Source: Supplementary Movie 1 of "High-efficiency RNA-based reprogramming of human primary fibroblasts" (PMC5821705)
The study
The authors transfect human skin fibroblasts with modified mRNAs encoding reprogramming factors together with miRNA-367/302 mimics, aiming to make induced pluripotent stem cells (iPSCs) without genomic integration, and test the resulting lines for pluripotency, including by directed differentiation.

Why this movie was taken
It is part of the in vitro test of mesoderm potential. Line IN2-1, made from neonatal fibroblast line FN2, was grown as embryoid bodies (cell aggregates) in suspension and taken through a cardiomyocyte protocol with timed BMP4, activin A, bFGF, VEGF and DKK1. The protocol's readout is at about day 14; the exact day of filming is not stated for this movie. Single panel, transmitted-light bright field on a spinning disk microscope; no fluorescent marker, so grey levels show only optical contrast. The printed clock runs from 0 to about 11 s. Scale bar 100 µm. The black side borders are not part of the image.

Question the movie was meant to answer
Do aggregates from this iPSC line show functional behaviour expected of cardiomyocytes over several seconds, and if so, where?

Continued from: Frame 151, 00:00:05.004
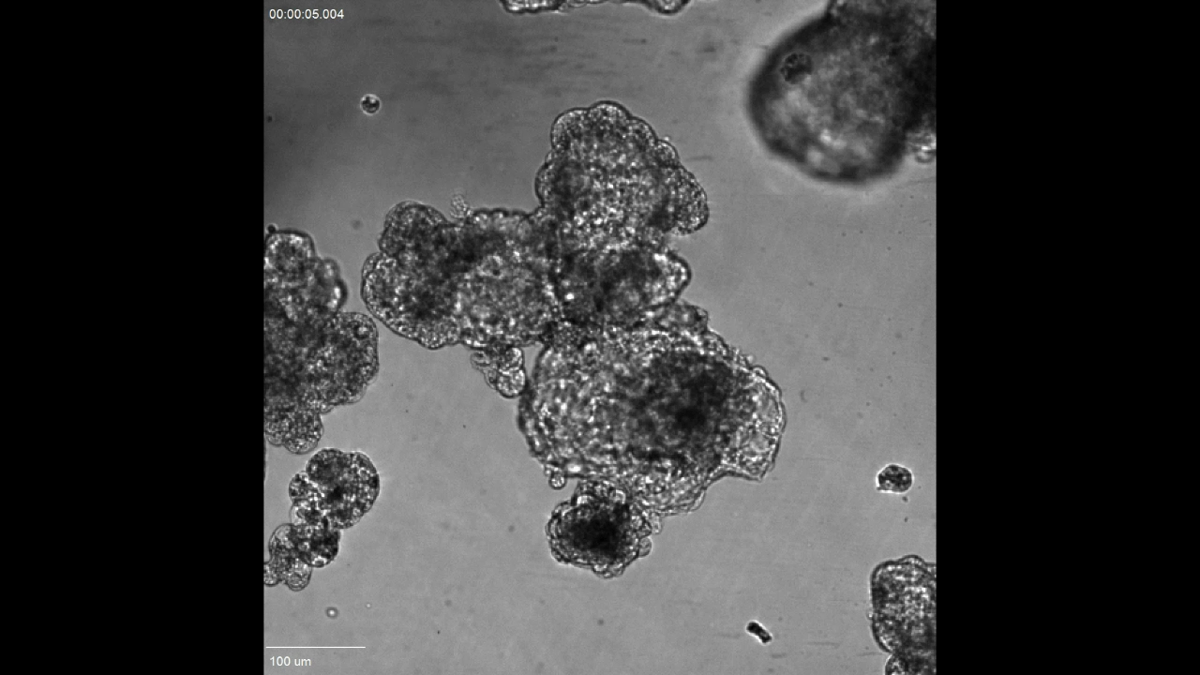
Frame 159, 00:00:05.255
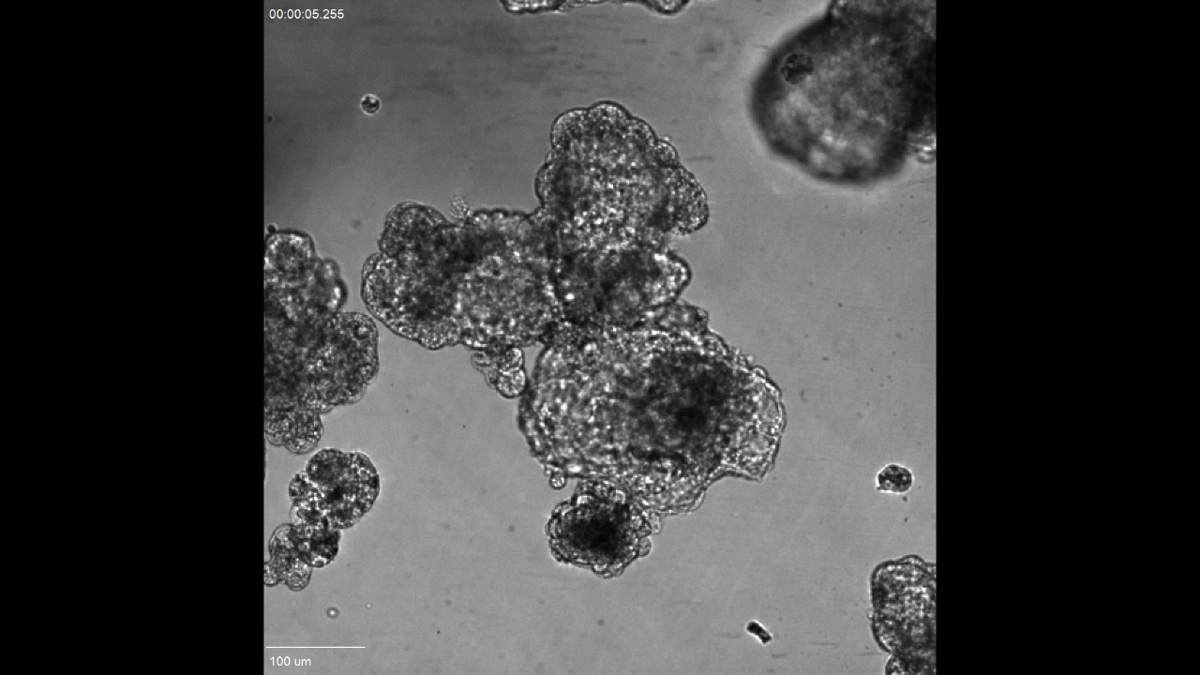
The out-of-focus aggregate is finishing its relaxation, while the central aggregate is already within about 0.3 µm of rest. After a withdrawal of about 3.5 µm in the previous quarter second, its margin facing the central aggregate retreats about 3 µm more, leaving less than 1 µm, and the mottled interior near that margin follows by about 1.5 µm. Its first cycle returned in the same way, so the recoil is reproducible. Calcium removal and cross-bridge detachment probably set its pace together with viscous resistance in the tissue, but bright field cannot separate them.

The central aggregate's side lobe, attached body and largest lobe show almost no movement, so its relaxation had largely ended by 5.0 s. This supports a longer mechanical cycle in the out-of-focus aggregate, at least in its recoil. Loose cells stay in place, which argues against flow.

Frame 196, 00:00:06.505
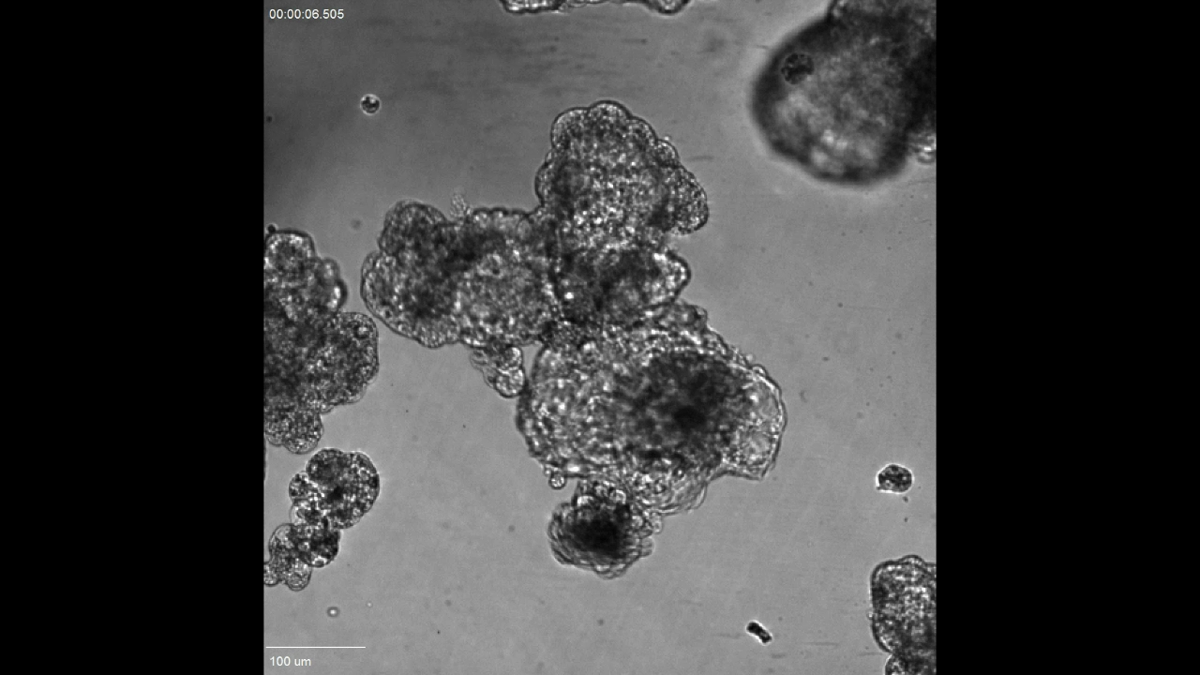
The central aggregate's coupled patch rests for at least a second, then fires a fourth time, so its roughly 2 s rhythm now spans three intervals. Its lobes hold still through 6.25 s. By 6.5 s the side lobe, its cell clump and the dark attached body have doubled outlines, while the largest lobe's dark interior smears and its lower margin blurs. The scalloped lobe again stays sharp, so the same tissue is being recruited. Between beats the pacemaker cells are probably depolarising slowly toward threshold; in other iPSC-derived cardiomyocytes, HCN "funny" current and spontaneous calcium release contribute, but neither produces visible movement here.

The out-of-focus aggregate, at rest since about 5.5 s, does not move with this beat. The two therefore fired together at 4.5 s but not now, which weakens a shared trigger and supports independent pacemakers. If its single 3.25 s interval is representative, it should fire near 7.75 s.

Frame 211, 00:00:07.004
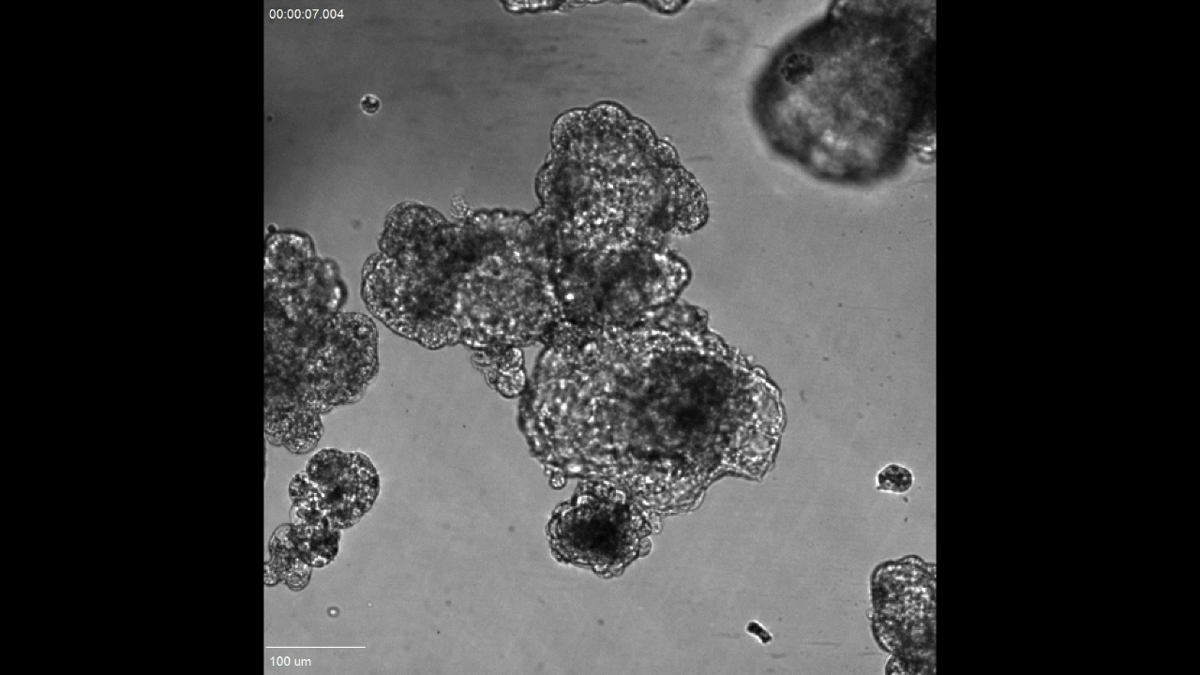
The central aggregate's coupled patch completes its fourth contraction and relaxes, so the mechanical cycle is as repeatable as its timing. The dark attached body and the side lobe reach their furthest displacement, about 3 µm, near 6.75 s, and by 7.0 s both are sharp and within half a micrometre of rest. The attached body turns back by about 2° while the largest lobe's dark interior shifts about 2 µm the other way, toward its far margin, which swings back too. The same opposed settling followed the third beat, which supports elastic recoil of strained tissue as cross-bridges detach, rather than passive drift. Slightly less displacement remains in the side lobe than at the matching point of the third beat, so this twitch probably began a little earlier relative to sampling; quarter-second steps cannot show more.

The scalloped lobe settles by about 1 µm. The out-of-focus aggregate holds still, now about 2.5 s past its last advance. Its silence through a full central beat further supports separate pacing.

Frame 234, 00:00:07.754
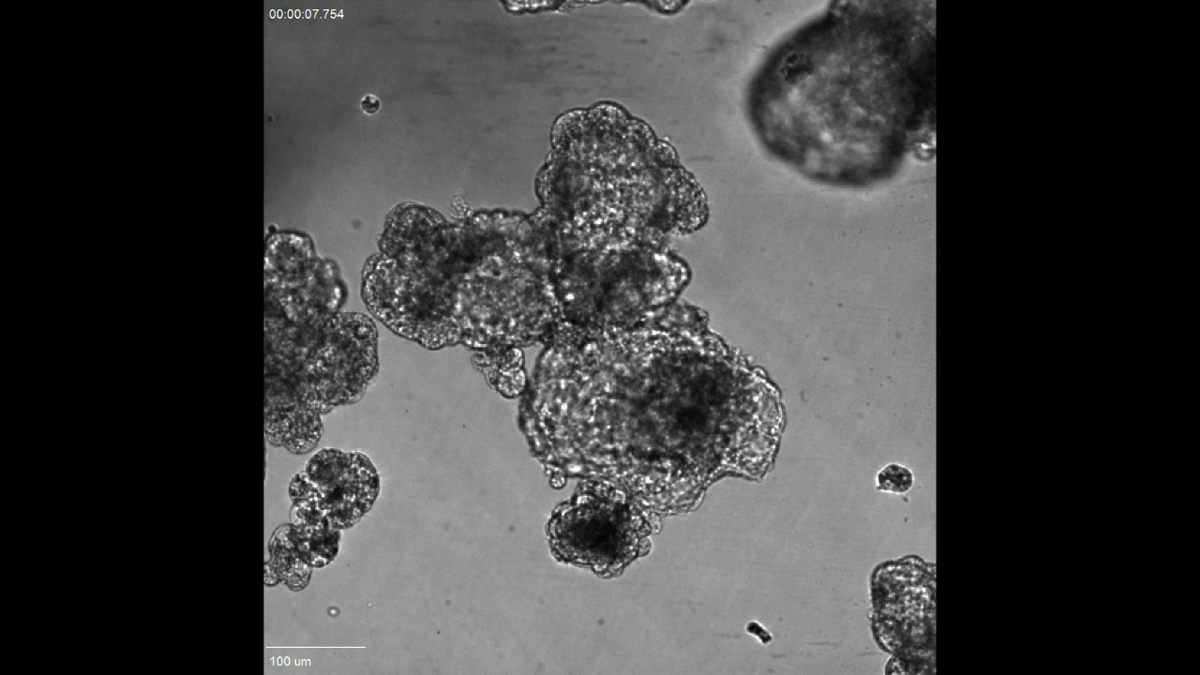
The out-of-focus aggregate fires a third time, near the 7.75 s its earlier interval predicted, so it too has a regular pacemaker of about 3.25 s, or roughly 18 beats per minute. It rests through 7.5 s, then its margin facing the central aggregate advances 4–5 µm within a quarter second. The bright interior patches near that margin shift the same way and change shape, and the lower edge moves slightly outward. The dark clump and the small body at its far side blur, so more of the aggregate is moving than the facing margin alone. As in its earlier beats, this abrupt advance from rest fits active shortening within the tissue.

The central aggregate stays quiet, about 1.25 s after its last beat. Each aggregate has now fired without the other, making the coincidence at 4.5 s most likely chance overlap of two rhythms. The slower pace probably reflects slower pacemaker depolarisation or a longer action potential, which bright field cannot distinguish.

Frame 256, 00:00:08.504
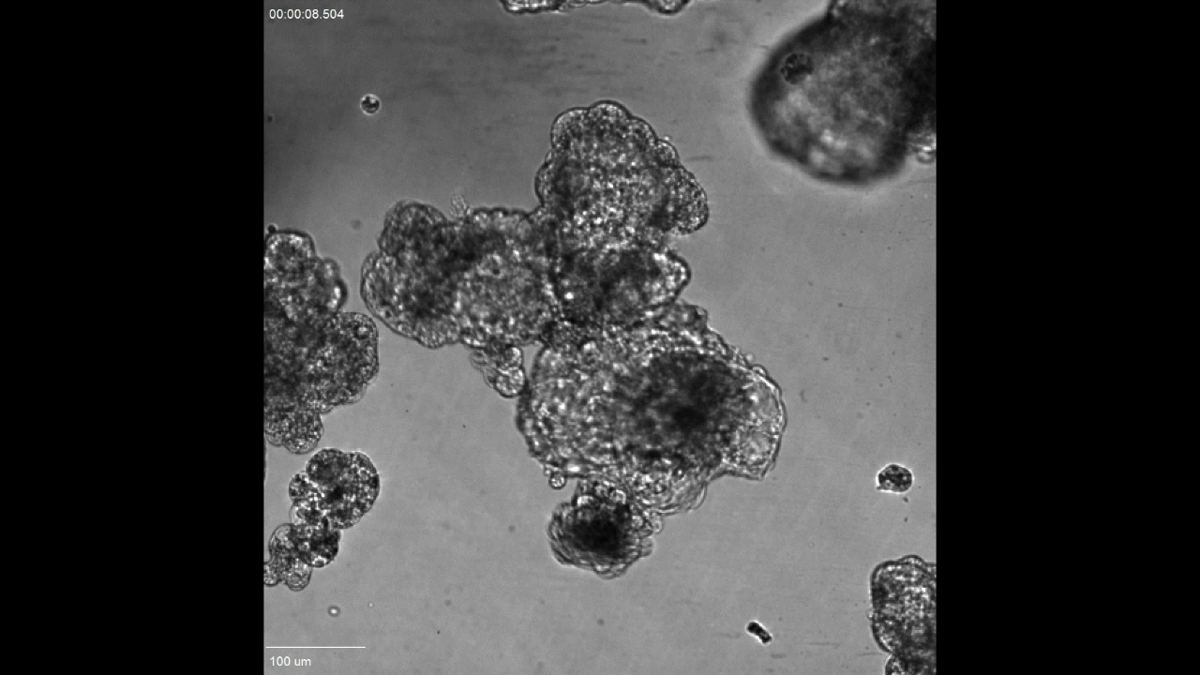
The central aggregate's coupled patch fires a fifth time, on schedule, so its roughly 2 s rhythm now spans four intervals. It rests through 8.25 s, then the side lobe, its cell clump and the dark attached body smear again and the largest lobe's lower margin doubles, while the scalloped lobe stays sharp. Such regularity fits a dominant pacemaker driving one gap-junction-coupled network.

The out-of-focus aggregate does the opposite in that quarter second: its facing margin withdraws about 4 µm as its tissue relaxes. It had gone on advancing to about 7 µm by 8.0 s, its lower edge drawing in by over 1 µm after its first outward bulge, and had already begun to retreat by 8.25 s, to about 5 µm. The sampled steps fall a little earlier in this contraction than in the previous two, so its longer-looking advance probably does not mean a longer contraction. One aggregate contracting while the other recoils further supports independent pacing.

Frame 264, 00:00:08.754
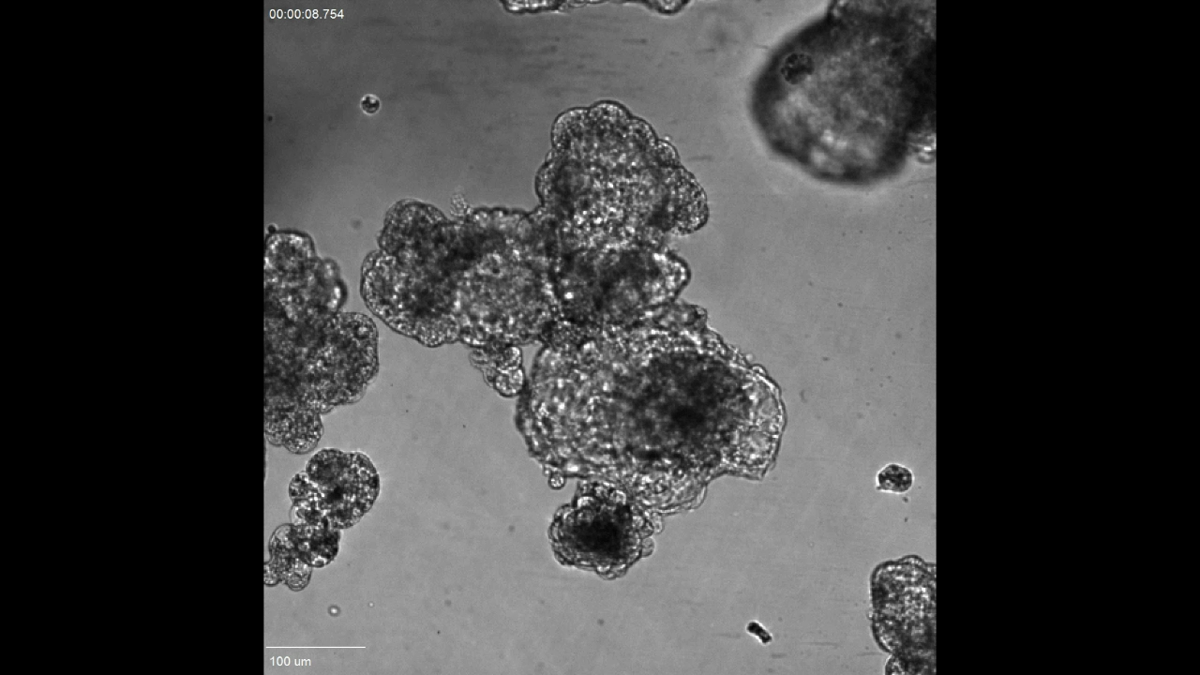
The central aggregate's coupled patch is near the peak of its fifth twitch. The dark attached body, its outlines doubled at 8.5 s, now shows distinct surface cells, and the side lobe and its cell clump are mostly sharp, yet all lie further from rest than before, about 3 µm at their free ends. The largest lobe's lower margin is less doubled, and its dark interior is displaced by about 2.5 µm. After the third beat, the same sharpening came before recoil, so this is a turning point, with cross-bridges probably still bearing tension until calcium falls.

The scalloped lobe is shifted by only about 1 µm, together with its neighbours and without changing shape. The out-of-focus aggregate's facing margin withdraws by another 1 µm to within about 0.3 µm of rest, as at the end of its earlier cycles. So one aggregate is near peak shortening while the other is almost at rest, still keeping separate time.

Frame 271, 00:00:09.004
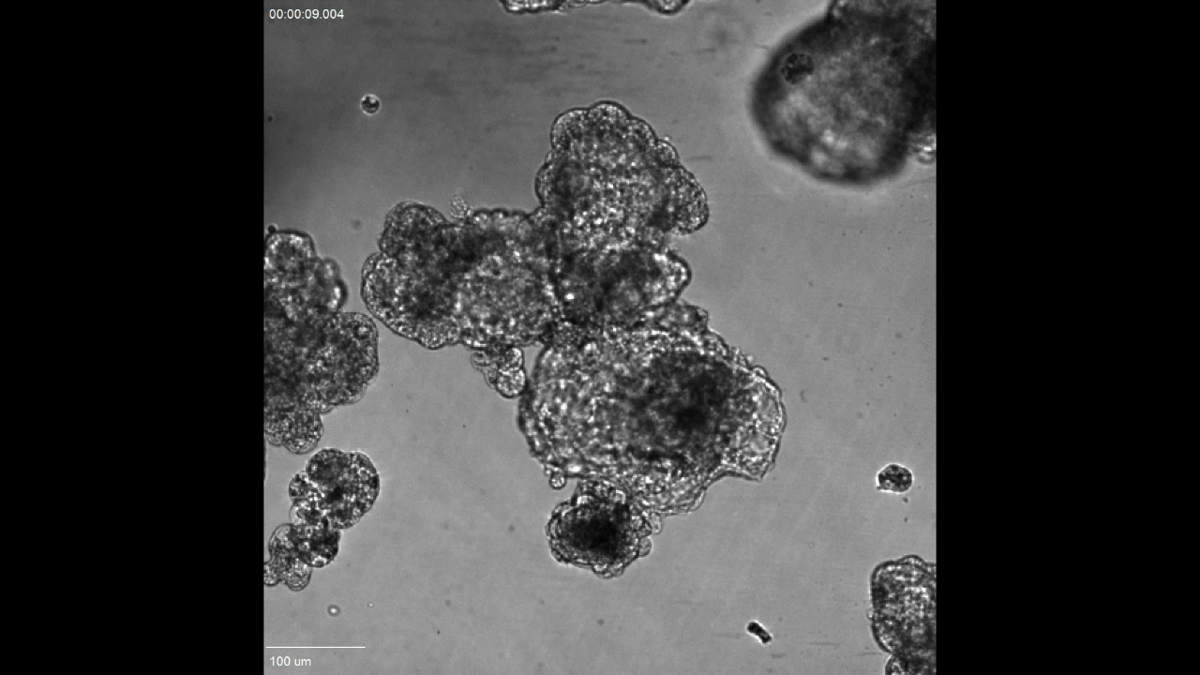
The central aggregate's coupled patch now relaxes from its fifth beat, which supports reading the sharpness at 8.75 s as a turning point rather than the end of recoil. The largest lobe's dark interior moves back by about 2 µm, its far margin swings back by a similar amount mostly along its own edge, and the side lobe and its cell clump return by about 2 µm. The dark attached body turns back by about 2°, in the opposite direction.

The tissue that visibly changes size lies between the dark interior and the translucent far margin, and in the bulge below: it shrank by roughly 4-5% at the peak and has now re-expanded, as the stretched margin shortens. Shortening sarcomeres are therefore probably in that part of the largest lobe. The attached body and side lobe move without measurable internal change, as passively carried bodies would, although projected bright-field motion cannot exclude contraction there or out-of-plane rotation.

Loose cells and the out-of-focus aggregate show no clear movement, so the recoil is local and the second aggregate has come to rest.

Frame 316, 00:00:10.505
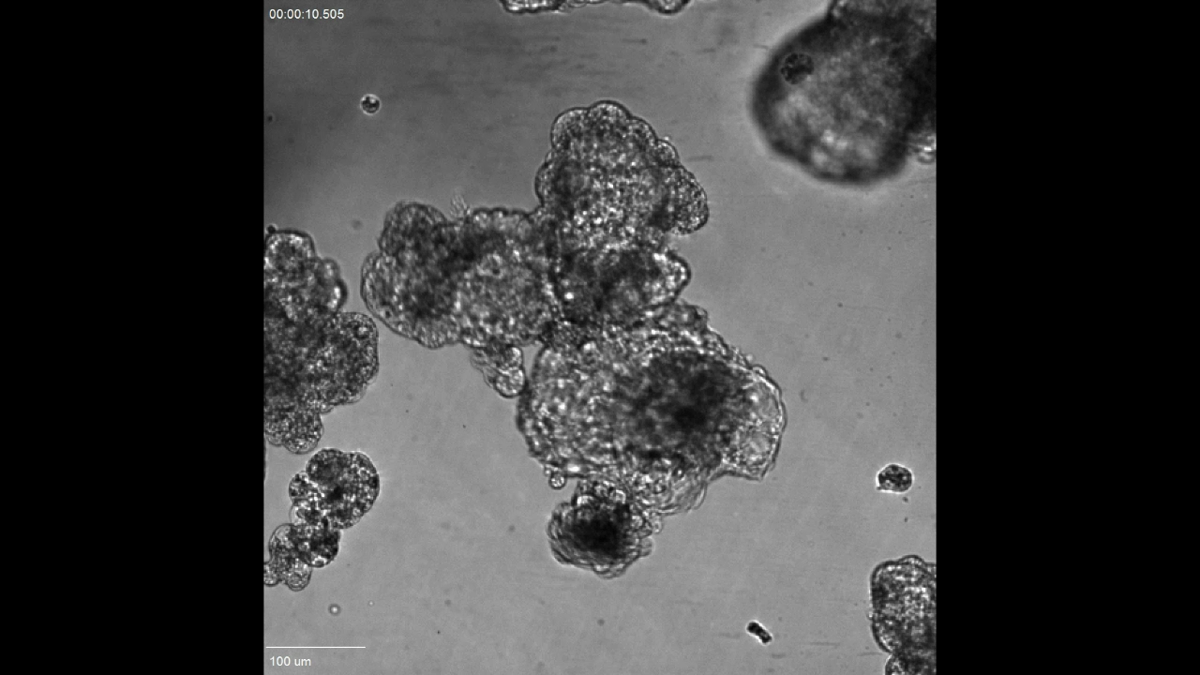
The central aggregate's coupled patch rests through 10.25 s, then fires a sixth time. Five intervals now average about 2.0 s, so its pacemaker holds near 30 beats per minute, although quarter-second sampling hides smaller beat-to-beat variation. The largest lobe's dark interior smears and its lower margin streaks, its far margin blurs too, and the scalloped lobe remains sharp, so the same tissue is probably recruited again.

The side lobe's outlines double most at its free end and much less near its junction with the other lobes. The dark attached body likewise smears more along its free edge than where it joins the largest lobe. Movement growing with distance from an attachment, with no measurable shortening inside either body, fits rigid bodies swung as levers by contracting tissue near their bases. That favours passive carriage, though contraction within them is not excluded.

The out-of-focus aggregate shows no clear advance, as its slower rhythm predicts; its next beat would be due near 11 s.

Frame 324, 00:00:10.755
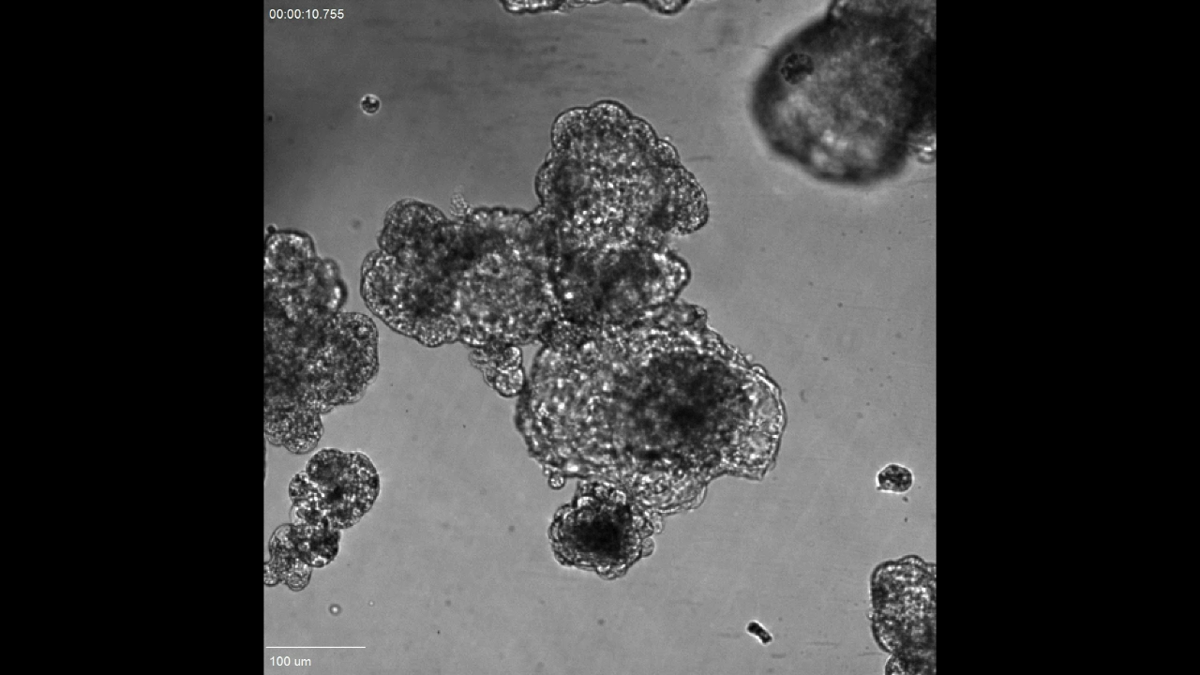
The central aggregate's coupled patch is near peak shortening in its sixth twitch, reached again within half a second of rest, so the contraction is as repeatable as the rhythm. The side lobe's free end and the dark attached body's free edge, both doubled at 10.5 s, now have single outlines because they have slowed, but both have moved further, to about 3 µm from rest. The streaks on the largest lobe's lower margin have merged into one edge, and its dark interior has moved on by another 1-1.5 µm.

After the third and fifth beats, the same sharpening preceded recoil. The tissue is therefore at a turning point, with cross-bridges probably still holding tension until cytosolic calcium falls. The sixth recoil itself is not yet visible.

Loose cells stay still, and the scalloped lobe is lifted by only about 1 µm. The out-of-focus aggregate also remains at rest, about 3 s after its last advance, which is still compatible with its slower, roughly 3.25 s rhythm.

